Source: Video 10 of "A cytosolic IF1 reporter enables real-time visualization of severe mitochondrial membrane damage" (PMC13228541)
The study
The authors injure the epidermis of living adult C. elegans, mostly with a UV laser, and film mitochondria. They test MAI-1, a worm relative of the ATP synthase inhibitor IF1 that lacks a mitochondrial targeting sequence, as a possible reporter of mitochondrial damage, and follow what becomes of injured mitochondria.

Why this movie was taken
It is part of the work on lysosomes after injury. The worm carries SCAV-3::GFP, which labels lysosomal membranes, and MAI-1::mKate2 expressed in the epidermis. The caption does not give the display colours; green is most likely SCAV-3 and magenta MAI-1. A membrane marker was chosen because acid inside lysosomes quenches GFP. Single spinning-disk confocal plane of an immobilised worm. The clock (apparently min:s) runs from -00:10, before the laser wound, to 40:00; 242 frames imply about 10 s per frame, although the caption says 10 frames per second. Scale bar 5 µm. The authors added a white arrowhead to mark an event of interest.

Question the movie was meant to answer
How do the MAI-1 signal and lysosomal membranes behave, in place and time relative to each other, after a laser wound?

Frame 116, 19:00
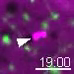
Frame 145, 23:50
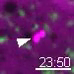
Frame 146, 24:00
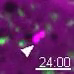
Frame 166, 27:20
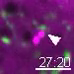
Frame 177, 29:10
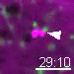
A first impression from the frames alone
The pair turns slowly one way for about 10 min, then swings back quickly and overshoots before it is wrapped. Seen: the long axis is nearly horizontal at 18:10, tilts progressively to roughly 50 degrees by 27:20, is back near horizontal at 29:10, and then continues the opposite way to nearly vertical by 33:00-34:10. The lobes stay joined and the adjacent void moves little. The notes report tilting and pivoting but not this reversal and change of speed. Inference: a slow drift followed by a rapid reverse swing looks like release of a restraint or a switch of pulling direction (detached tether, opposing motors, or a severed link to the mitochondrial network). SCAV-3 gathers only after it. Angles are my estimates from the sampled frames.

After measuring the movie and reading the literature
Damaged mitochondrion swings around as a lysosome docks
In one filmed wound, a two-lobed injured mitochondrial remnant in worm skin tilted slowly one way for about seven minutes, paused, then swung about 100 degrees back in just over two minutes, starting within half a minute of a lysosome apparently docking on one end; what drove the swing is not known.

What drove this swing was not tested, and the one comparison available speaks against a lysosome being required. There is no cytoskeletal marker, no force readout and only one event.

What is seen is solid. The injured remnant is a two-lobed body about 1 µm between lobe centres. I fitted both lobes in every frame from 14 on and checked the axis with a second method and synthetic pairs. The axis wanders until about 17.5 min, tilts at 5.5 degrees per minute to about 50 degrees by 24.7 min, and stays there for over three minutes. From 28.0 to 30.3 min it reverses by about 102 degrees at near 50 degrees per minute, then creeps to vertical by about 33 min. From 9 to 28 min no 130 s interval changed by more than 20 degrees. The slow tilt is only weakly beyond the remnant's own wandering (p about 0.02), so the swing is the strong part.

It is a pivot: lobe B stays nearly still while lobe A travels about 1.8 µm. The surroundings shift about half a micrometre the opposite way without rotating. Together with a brightening of A, that shows some tissue or focus movement in the same interval.

The reader's claim that SCAV-3 gathers only afterwards is wrong. A SCAV-3 body closes on lobe B at 27:40, about 30 s before the swing. A second body and lobe A approach each other from 2.3 to 1.2 µm, and A carries SCAV-3 at 29:20, mid-swing. The meeting itself is hidden because the authors' arrowhead is moved there. A later gains more SCAV-3 than B and loses MAI-1 while B does not.

Does contact cause the swing? Of three contact episodes up to swing onset, one was followed by a large swing; the others gave at most 21 and 13 degrees. In Video 9 a two-fragment remnant turned about 63 degrees at a similar speed with no NUC-1 body within about 1.5 µm. So active repositioning, with docking as partner or coincidence, is my preferred inference (about 50%); a lysosome-driven swing gets 25%, and release of a restraint 12%.

The paper describes approach and envelopment; Fig. 8D shows both orientations without the motion between. Rotation of cargo coupled to microtubule transport and lysosome fusion is known for phagosomes. What remains new is one well-measured swing of one damaged mitochondrial remnant.

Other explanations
1) Lysosome docking drives or hinges the swing (about 25%). For: timing and pivot end in 1 event. Against: 1 of 3 contact episodes led to a large swing; Video 9 turned without contact.
2) Release of a restraint or severed tether, the first reader's idea (about 12%). For: plateau followed by a sudden reversal that slows. Against: no tether seen; the body goes far past every earlier resting angle (3-33 deg), and the start is stuttering (41, 44, 37, 25, 37, 25 deg). Not excluded.
3) Tissue movement or focus change as main cause (about 8%). For: 0.4-0.55 µm landmark shift in the same interval and brightening of A at frame 178. Against: landmarks do not rotate and move opposite to A.
4) Random rotational diffusion: about 5% for the swing (0 of 200,000 resamples, which assume stationary steps); a live option for the slow tilt (p about 0.02).
5) Lobe swap or arrowhead artefact: rejected by 10 s continuity, masking and a second method.

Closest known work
Nearest: PMC9512794 (opened at matching passages). Snowman-shaped sensors in macrophage phagosomes rotate between runs at up to 0.15 rad/s in a microtubule-dependent way, and faster rotation goes with faster lysosome fusion (40 phagosomes, 22 cells). Same: rotation of a degradative cargo around lysosome encounter; our peak, about 0.04 rad/s, is within that range. Left as new: the cargo is a laser-damaged mitochondrial remnant in living worm skin, and the slow-tilt, pause, reverse-pivot sequence, in 1 event.
PMC5638882 (opened at passages): vesicle cargo turns and reverses at pauses, attributed to track switching or motor rearrangement; different cargo, seconds rather than minutes.
PMC5670236 (opened at passages): SIM of lysosome-mitochondrion interactions; no rotation in the passages found.
PMC11304332, PMC5932465: search results only, not opened.
PMC13228541: the source.

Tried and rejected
Duplicate or spliced frames: none. Whole-field rotation: absent. Lobe swap: rejected. Arrowhead or saturation bias: masked, clipped model, checked by moments and synthetic pairs. Random walk: rejected for the swing, only weakly for the slow tilt. 'SCAV-3 gathers only after': rejected. Lysosome contact as sufficient: not supported, 1 of 3 episodes. Lysosome contact as necessary for a fast turn: not supported, Video 9; caveat that NUC-1 is a lumen marker, so a dim or thin lysosome could be missed, and Video 9's fragments are looser (6-10 px apart), so fragment rearrangement could mimic rotation. Some automatic nearest-SCAV-3 values for A (y 41-47, x 30-33) are arrowhead edges and were not used. My first version gave the 6:20 contact about 12 degrees; remeasured, it is up to 21.

